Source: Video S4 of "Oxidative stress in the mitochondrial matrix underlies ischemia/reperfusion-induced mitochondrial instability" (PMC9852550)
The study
The authors grow confluent monolayers of neonatal rat ventricular myocytes, make the centre ischemic by laying a glass coverslip on it, lift the coverslip to mimic reperfusion, and study mitochondrial membrane potential, oxidative stress, calcium and electrical activity.

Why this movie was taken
It is one of three voltage-mapping movies of monolayers preincubated with, and kept in, GSH monoethyl ester (GSH-MEE), a membrane-permeable form of the antioxidant glutathione. The caption of this one mentions no coverslip or reperfusion, so it is probably the non-ischemic recording, but this is not stated outright. Sarcolemmal voltage is mapped with the dye di-4-ANEPPS and a 464-photodiode array; the mapped area appears as a single hexagon. Colour is voltage: a change from blue to red means depolarization of the cell membrane. The monolayer is paced at 1 Hz, 3 volts, by bipolar point electrodes at its edge. Individual cells are not resolved. Frame interval and scale are not given; no clock is printed. The last frame is blank.

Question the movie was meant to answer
How does membrane voltage change across the paced, GSH-MEE-treated monolayer, where and when?

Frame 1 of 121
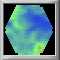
The system is a sheet of neonatal rat ventricular myocytes joined by gap junctions, so that it conducts as a single excitable tissue. In such monolayers, a pacing pulse at the edge brings the nearest cells to threshold and their sodium channels open. Current passing through connexin channels then excites the next cells, and the action potential spreads as a wave. Calcium current sustains each cell's plateau before potassium currents repolarize it. di-4-ANEPPS in the sarcolemma reports that voltage, averaged over many cells at each photodiode.

GSH-MEE should raise the glutathione available to cytosol and mitochondria. In oxidatively stressed heart, unstable mitochondrial potential can leave cells inexcitable and block conduction, the "metabolic sink" (PMC4099963), probably in part through sarcolemmal K-ATP channels. The wider study therefore asks whether buffering oxidants preserves excitation; this recording is probably the non-ischemic reference.

At this moment most of the sheet lies at low to intermediate voltage, with no sharp wavefront. A broad region on one flank reads most polarized, the opposite flank clearly less so, and a small patch at one margin is the most depolarized. That patch could be a beat starting near the electrode, the last cells to repolarize, or uneven baseline signal; a single frame cannot distinguish these.

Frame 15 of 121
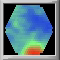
A new beat has started: myocytes at one margin, overlapping and just beside the earlier patch, have fired together, as expected at a pacing electrode. Until the frame before, the sheet was quiet and its signal drifted slowly toward more polarized, most clearly on the flank opposite the most negative region. The strong depolarization then appeared within a single frame, an abruptness that fits sodium-channel upstrokes.

The excited area is already a half-dome with its peak at the edge, the shape expected when a point source recruits neighbours through gap junctions. Its graded rim probably combines cells just beginning their upstroke, current leaking ahead of the front, and averaging between photodiodes. Farther away the cells are still polarized, so they remain available to be excited.

The patch in the first frame was fading with the rest of its side of the sheet before this beat, so it was not the beat's onset; late repolarization or uneven baseline signal remains possible.

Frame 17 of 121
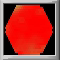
The action potential has swept the whole mapped sheet as one unbroken wave. The half-dome of firing cells widened into a broad, outward-curving front past the middle, running farther along the most polarized flank than along the opposite one, then reached the far side within two frames. Each newly fired cell probably supplied enough sodium current through gap junctions to bring its neighbours to threshold. The front shows no gap or detour, so there is no sign of conduction block, and the flank that was most polarized fired as fully as the rest, although much of the signal is at the top of its display range.

The cells in the far corner diagonally opposite the origin are still climbing, making them the last recruited. Near the origin, voltage has already slipped slightly from its peak, probably as sodium channels inactivate and early outward potassium current begins. Nearly every cell is thus depolarized at once: the action potential outlasts the crossing time, so most cells are probably refractory, leaving little room for re-entry. Uninterrupted conduction fits a non-ischemic sheet, but cannot by itself show what GSH-MEE contributes.

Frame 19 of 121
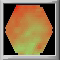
The sheet is now repolarizing, broadly in the order in which it fired. The cells in the far corner first completed their upstroke, so the wave reached every mapped region. Meanwhile voltage was already falling near the origin. That fall then spread through the middle, leaving the origin side and a central tongue near mid-voltage while the far corner stays closest to its peak. This supports the earlier reading that the slip near the origin was early recovery.

Calcium current is probably inactivating while outward potassium current takes over. Voltage starts down almost as soon as it peaks, with no long, flat plateau, which fits the roughly triangular action potential of rat myocytes.

Recovery is less uniform than activation: both flanks lag behind the centre, and a small patch near the origin stays more depolarized than its neighbours. That patch could be cells with longer action potentials or a photodiode scaled differently. No new wavefront arises from it.

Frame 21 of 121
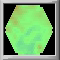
The whole sheet continues to repolarize, as outward potassium current probably outweighs the remaining inward calcium current. The origin side and parts of the central tongue have dropped just below mid-voltage, while the far corner, last to fire, remains slightly above it. The far corner thus seems to follow much the same course about two frames late, suggesting that action potentials last roughly as long at both ends and that much of the recovery gradient is inherited from conduction delay.

Through most of the middle, voltage fell more in the first frame of this interval than in the second, so recovery may be entering its slower late phase. The flanks still lag a little, but differences have narrowed; current through gap junctions would help even them out. The small patch near the origin falls in step with its neighbours and excites nothing, so it shows no sign of being an ectopic trigger. Most cells are probably still refractory, because sodium channels recover only near resting voltage.

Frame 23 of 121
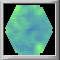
The myocytes are repolarizing almost together: voltage has fallen across the whole sheet, and most of it now lies well below the middle of the range. Outward potassium current probably dominates as calcium current shuts off. Much of the middle fell by similar steps in both frames, so the slower late phase I suggested earlier is not yet general; only the origin side shows slight slowing.

The far corner has reached roughly the voltage the middle had two frames ago, again fitting inherited conduction delay. Yet the most polarized cells now form a central streak rather than lying at the origin, and one flank has caught up while the far-corner flank still lags. Small local differences in action potential duration, or in signal scaling, must therefore overlay that delay.

The patch near the origin falls too, but now stands out more from its neighbours. Its cells may recover later, although coupling should blunt such a difference, so an optical cause remains possible. No new wave starts there.

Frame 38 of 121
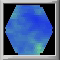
The sheet has finished repolarizing and entered diastole. Voltage fell steeply over the first two frames and more gently over the next three, then stayed almost level. The far corner, last to fire, was still behind early in the fall but then caught up, again fitting inherited conduction delay. Inward-rectifier potassium current probably now holds the cells near rest, while sodium channels recover and restore excitability. No new wave or sustained diastolic depolarization appears, so the sheet shows no sign of spontaneous firing.

The remaining differences are standing ones: one flank reads most negative, and the patch near the origin stays less polarized, flickering without a lasting fall. Late repolarization, which I suggested for this patch, now looks unlikely as the main cause; a photodiode offset, or cells with a less negative resting potential, fits better. The first frame shows much the same pattern, so it was largely a resting map too. Yet the sheet now reads lower than it did just before the beat, by about a tenth of the action potential's swing. Baseline drift of the dye signal explains that more simply than a more negative resting potential.

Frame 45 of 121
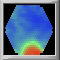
The pacing site has launched a second beat: myocytes at the same margin have jumped from rest to strong depolarization in about one frame, again as a half-dome centred at the edge. Sodium channels there have evidently recovered enough for an upstroke, and gap-junction current is probably already recruiting neighbours ahead of the front. The rest of the sheet remains polarized and available to be excited.

Before this, the standing patch only flickered, with no steady diastolic climb. The same origin, an abrupt start and an apex beside the patch all favour the electrode over a spontaneous focus.

This beat comes thirty frames after the last. If each 1 Hz pulse captures, a frame represents roughly 33 ms, so the first wave crossed in less than 0.1 s. Most cells then recovered by 80% about 0.23 s after firing, and the sheet took about 0.4 s to settle. That is longer than the mean of about 115 ms to 80% recovery in one set of paced neonatal rat cultures (PMC5431527), so conditions may differ, or the frame interval may be shorter than I assume.

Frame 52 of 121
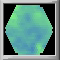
The second paced beat has repeated the first closely: the wave crossed the whole sheet within about two frames, and the myocytes are now repolarizing together. Gap-junction current again probably recruited the cells without a gap or detour, and the far corner again fired last. Recovery then began near the origin, probably as calcium current waned and outward potassium current took over. The origin side is now most polarized while the far end lags by roughly a frame or two, again largely matching conduction delay. The peak reads lower than in the first beat, but so did the resting level before it, and the swing and duration are nearly unchanged. That fits baseline drift, not weaker action potentials, and these two beats show no obvious alternans.

The patch near the origin and its adjoining margin reached a weaker peak than the surrounding cells, yet the patch now reads more depolarized. A smaller voltage signal there, optical or cellular, explains this better than the simple offset I suggested earlier. Conversely, the flank that rests most negative reached the strongest peak. Across the whole sheet, resting level and swing mirror each other closely, so much of the resting pattern is probably signal size and not true resting potential.

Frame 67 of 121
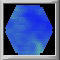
The sheet has completed its second recovery and is back in diastole. Myocytes lost most of their remaining depolarization within about three frames, settled a little further over the next few, then stayed nearly level. Late outward potassium current probably finished the repolarization, with inward-rectifier current now holding the cells near rest.

At the far end, cells on the flank that rests most negative were among the last to recover, yet soon became the most polarized again. They had fired before the farthest margin but recovered slightly after much of it, so late activation alone does not explain their lag; their action potentials may last about half a frame longer. The far end of the opposite flank still reads slightly less negative, so part of the lag I attributed to conduction delay may be a standing difference.

The patch near the origin again only flickers. No propagating afterdepolarization or early beat appears. Diastole keeps the previous pattern at a slightly lower level, so the baseline has drifted again, while the sheet itself looks stable and pacing-driven. Without an untreated comparison, this stability cannot be credited to GSH-MEE.

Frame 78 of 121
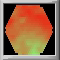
The electrode has captured a third beat, and the whole sheet is again depolarized. After diastole with only flicker, myocytes at the pacing margin, overlapping the edge of the standing patch, began to rise abruptly. Two frames later a continuous front had passed the middle, and one frame after that the far side had fired. The beat again arrives about thirty frames after the last, so sodium channels are evidently recovering enough to fire with each presumed 1 Hz pulse.

The front led across the flank that rests most negative and lagged on the opposite one, as it had in both earlier beats. The electrode's off-centre position may explain much of this tilt, though directional differences in gap-junction coupling could add to it.

The origin side has already lost about a quarter of its swing, and the cells nearest the pacing site about a third, while the far end and the leading flank remain near peak. Recovery thus again starts where activation did, probably as calcium current inactivates and outward potassium current grows. The similar course fits steady conduction without block or obvious alternans.

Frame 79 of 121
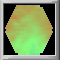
The third action potential is now in its fast repolarizing phase: within one frame (about 33 ms if each 1 Hz pulse captures), voltage has dropped across the whole sheet. Calcium current is probably inactivating while outward potassium current takes over. The origin side has reached the middle of the range, about half recovered, with the cells nearest the pacing site slightly further along.

The far end and the leading flank fell furthest, from near peak to roughly where the origin side stood one frame earlier. That again fits a similar action potential started later, though the larger signal on that flank exaggerates its drop. Cells on the lagging flank near the far corner fell less and are now the most depolarized, as expected if they fired last.

The patch beside the origin fell less than most of the origin side and barely stands out. A compressed signal would do just this: peaking lower and resting higher, it must cross its neighbours' level partway through the fall. No new front appears.

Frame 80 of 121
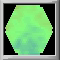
The myocytes are still repolarizing together, and the sheet is becoming more uniform because its late-firing cells are catching up. Cells on the lagging flank near the far corner, the most depolarized one frame ago, made one of the largest drops and now sit near mid-voltage with their neighbours. This supports late activation, rather than a much longer action potential, as the reason they trailed.

The origin side fell by a smaller step, to somewhat below mid-voltage, and the far end has reached about where the origin side stood one frame ago. Outward potassium current probably exceeds the waning calcium current everywhere, while gap-junction current helps even out the differences. The leading flank, toward the far end, stays slightly depolarized although it fired early; its larger signal may contribute, or its action potentials may last a little longer.

A small spot on the origin side stands out from its neighbours, but no new wavefront starts there.

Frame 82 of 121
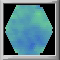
The myocytes are completing the steep part of their third repolarization: voltage falls across the whole sheet in both frames, taking most cells well below mid-voltage without general slowing. Outward potassium current probably still dominates, with inward-rectifier current growing as cells near rest. The origin side and centre are the most polarized, while the lagging flank and much of the far end fall steeply to catch up, as late-fired cells should.

Cells on the leading flank toward the far end are now the most depolarized, although they fired early and neighbours at the far margin have dropped further. A larger signal, which I suggested for this lag, fits poorly: nearing its very negative resting level, it should carry these cells below their neighbours. They also recovered late in the second beat, so locally longer action potentials are more likely.

The patch beside the origin stands out again, whereas the small spot on the origin side has vanished, so that was probably flicker. No new front arises.

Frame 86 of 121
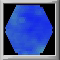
The sheet is passing from late repolarization into diastole for the third time. Voltage falls steeply over the first two to three frames, most in the far half and leading flank, then settles more gently; the origin side, already further recovered, takes smaller steps throughout. Calcium current has probably largely shut off, and inward-rectifier potassium current is pulling the cells toward rest, where sodium channels can recover.

Cells on the leading flank, the last to recover, made one of the largest drops. They drew level with their neighbours within about two frames and are now among the most polarized. Their lag was therefore brief and not a failure to repolarize. Their action potentials may still last slightly longer, but the return to a very negative level shows that the larger signal also shapes this region.

The far end of the lagging flank and the patch beside the origin stay less negative, as in earlier diastoles, but the patch now stands out over a smaller area near the margin. The whole sheet already reads lower than in the first two diastoles, so baseline drift continues and small changes in resting level should not be read as biology. No afterdepolarization or new wave appears.

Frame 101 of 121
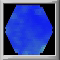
The sheet rests in its third diastole: after a little further settling in the first few frames, the myocytes hold nearly level. Inward-rectifier potassium current probably keeps them near rest while their sodium channels stay available. Across roughly half a second (if each 1 Hz pulse captures), no region climbs steadily and no wave or afterdepolarization spreads. The sheet thus shows no sign of pacemaking and appears to be waiting for the next pulse, due about thirty frames after the third beat began.

Cells at the far end of the lagging flank, the last to fire, settle most. The broad band there shrinks early to a small marginal spot, which waxes and wanes, then almost merges with its neighbours. The standing difference I suggested there is therefore not fixed; slow final repolarization or uneven baseline drift, plus signal noise, fits better. The patch beside the origin persists at the margin while flickering but covers less area than in the first diastoles, and the leading flank stays most negative. Both differences last, but the sheet is becoming more uniform at rest, as uneven drift between photodiodes would make it.

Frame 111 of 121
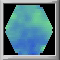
The sheet has fired a fourth paced beat and is already well into recovery. From a quiet diastole, myocytes at the pacing margin began to depolarize, again about thirty frames after the last onset. Within two frames a continuous front had passed the middle, and one frame later the far corner had fired too. The front again led along the leading flank, so this tilt is reproducible, whether it comes from the electrode's position or from directional coupling.

Recovery again starts at the origin side, where most cells now lie well below mid-voltage, probably as outward potassium current overtakes waning calcium current. The leading flank toward the far end trails despite firing early, strengthening the case for slightly longer action potentials there.

The patch beside the origin peaked weakly, yet its margin now stays above its neighbours; this compressed swing again favours a smaller signal. The beat's peak reads lower than before, but the resting level before it had fallen by a similar amount, so the swing is unchanged. Steady 1:1 capture continues, without block or obvious alternans.

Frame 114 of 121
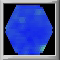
The myocytes are finishing the fourth repolarization, and the sheet is becoming uniform as late-recovering cells close the gap. Voltage falls over all three frames (about 0.1 s if each 1 Hz pulse captures). The origin side, already well below mid-voltage, makes smaller steps as it nears rest, while the far half and leading flank drop furthest. Inward-rectifier potassium current probably now adds to the outward current completing recovery, and sodium channels should be regaining availability.

The leading flank trailed at first but has nearly caught up, apart from a small spot near the far end. As in the third beat, any extra action potential duration there is therefore slight. This spot and another across the far half excite no neighbours, so they look more like local lag or flicker than triggers.

The patch beside the origin has fallen much less than the far half and now stands out strongly; with its weak peak, this again favours a smaller voltage signal. No afterdepolarization or new front appears.

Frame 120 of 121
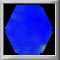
The sheet has completed its fourth recovery and entered diastole, with inward-rectifier potassium current probably bringing the myocytes to rest. The far half and leading flank make most of the remaining fall in the first two or three frames, then nearly level off. The origin side changes less, so the late-recovering leading flank is again the most negative region. Recovery is therefore complete, and no residual depolarization accumulates from beat to beat.

The resting level itself is the lowest yet, about a tenth of the swing below the third diastole. Between the first and fourth beats, rest and peak fell together by about a quarter of the swing, which itself stayed nearly constant. Baseline drift of the optical signal, such as dye bleaching or processing, fits this better than progressive hyperpolarization.

The small leading-flank spot fades progressively, favouring brief local lag. The one across the far half mostly fades with some flicker, so noise probably contributes. A marginal spot on the lagging flank brightens for about two frames and subsides without exciting neighbours. The patch beside the origin persists at the margin, again fitting a compressed signal.

The usable recording ends before another beat is due. It shows four captured, fully conducted beats, but not whether GSH-MEE caused that stability.

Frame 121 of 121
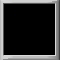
The myocytes give no readout here: the voltage map is blank across the whole sheet at once, which marks the end of the recording and not a change in membrane potential. The last physiological state seen is therefore diastole, with most cells strongly polarized and probably held near rest by inward-rectifier potassium current, and the patch beside the origin still standing out.

Taken together, the movie shows four paced beats starting at the same margin about thirty frames apart. Each crossed the sheet as one continuous front, probably driven by sodium current and gap-junction coupling, and the sheet then recovered broadly in the order it fired, with slight local lags. No block, re-entry or spontaneous beat appeared. That fits a well-coupled, probably non-ischemic monolayer that remains excitable in GSH-MEE; whether the antioxidant protects conduction needs the reperfusion and untreated recordings.

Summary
Neonatal rat ventricular myocytes form a sheet coupled by gap junctions, which conducts as one excitable tissue. Myocytes at the pacing margin fired first in four beats (near frames 15, 45, 75 and 105). If every 1 Hz pulse captured, one frame is about 33 ms. Each beat then crossed the sheet as one continuous front in less than 0.1 s, probably through sodium-current upstrokes and current passing through connexin channels. The far corner fired last. Calcium current probably sustained depolarization until outward potassium current took over, so recovery began at the origin side and spread broadly in firing order. Cells recovered by 80% about 0.23 s after firing and the sheet settled within about 0.4 s; inward-rectifier potassium current then probably held the cells near rest until the next pulse. No block, re-entry, propagating afterdepolarization or spontaneous beat appeared. The voltage map goes blank in frame 121, when the recording ends, so the last state seen is diastole.

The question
The movie clearly answers where and when voltage changed, at coarse resolution. Myocytes depolarized first at one margin (frames 15, 45, 75 and 105), the front passed the middle one frame later and reached the far side within about two frames (frames 17, 47, 77 and 107), and voltage fell from the origin side outward (frames 17–23 and 78–86). Quiet diastole separated the beats (frames 38, 67 and 101). It answers only partly in quantity: dye signals give relative voltage, the timing is inferred, and few frames sample each crossing. Rest and peak drift down together by about a quarter of the swing from the first to the fourth beat, while swing and duration hold steady. Video S5 from the same study drifts down too, even over its inexcitable ischemic centre, so this is probably optical and not hyperpolarization; it could hide a slow diastolic change. The movie cannot show what GSH-MEE contributes. The study's caption for Video S6 reports wavelets and re-entry on reperfusion despite GSH-MEE, so this sheet's stability may simply reflect the absence of ischemia; a matched untreated sheet is needed.

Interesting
1. Myocytes on the leading flank fired early, yet toward the far end they recovered late, with action potentials about half a frame (roughly 15 ms) longer than most of the sheet in beats two to four (frame 82). Lower potassium current is one possibility. Confidence is low to moderate, because the difference is below one frame. Faster sampling and a moved electrode would test it.

2. The front led along that same flank in all four beats (frames 16, 46, 76 and 106). Off-centre pacing may explain this, but aligned myocytes or uneven connexin43 could make conduction directional. The tilt is fairly certain; its cause is not. Pacing from several edges, then staining for actin and connexin43, would separate the explanations.

3. The patch beside the origin stayed less negative at rest (frame 86) and peaked weakly. Across the whole sheet, regions with a smaller swing read less negative at rest, so both the patch and the very negative leading flank are probably mainly differences in signal size. For the patch, poor dye signal, sparse myocytes, non-myocytes or electrode injury could cause this. It also shrank toward the margin as the baseline drifted. Rotating the dish, restaining, microelectrode recording and cell-type staining would tell an optical cause from a cellular one.

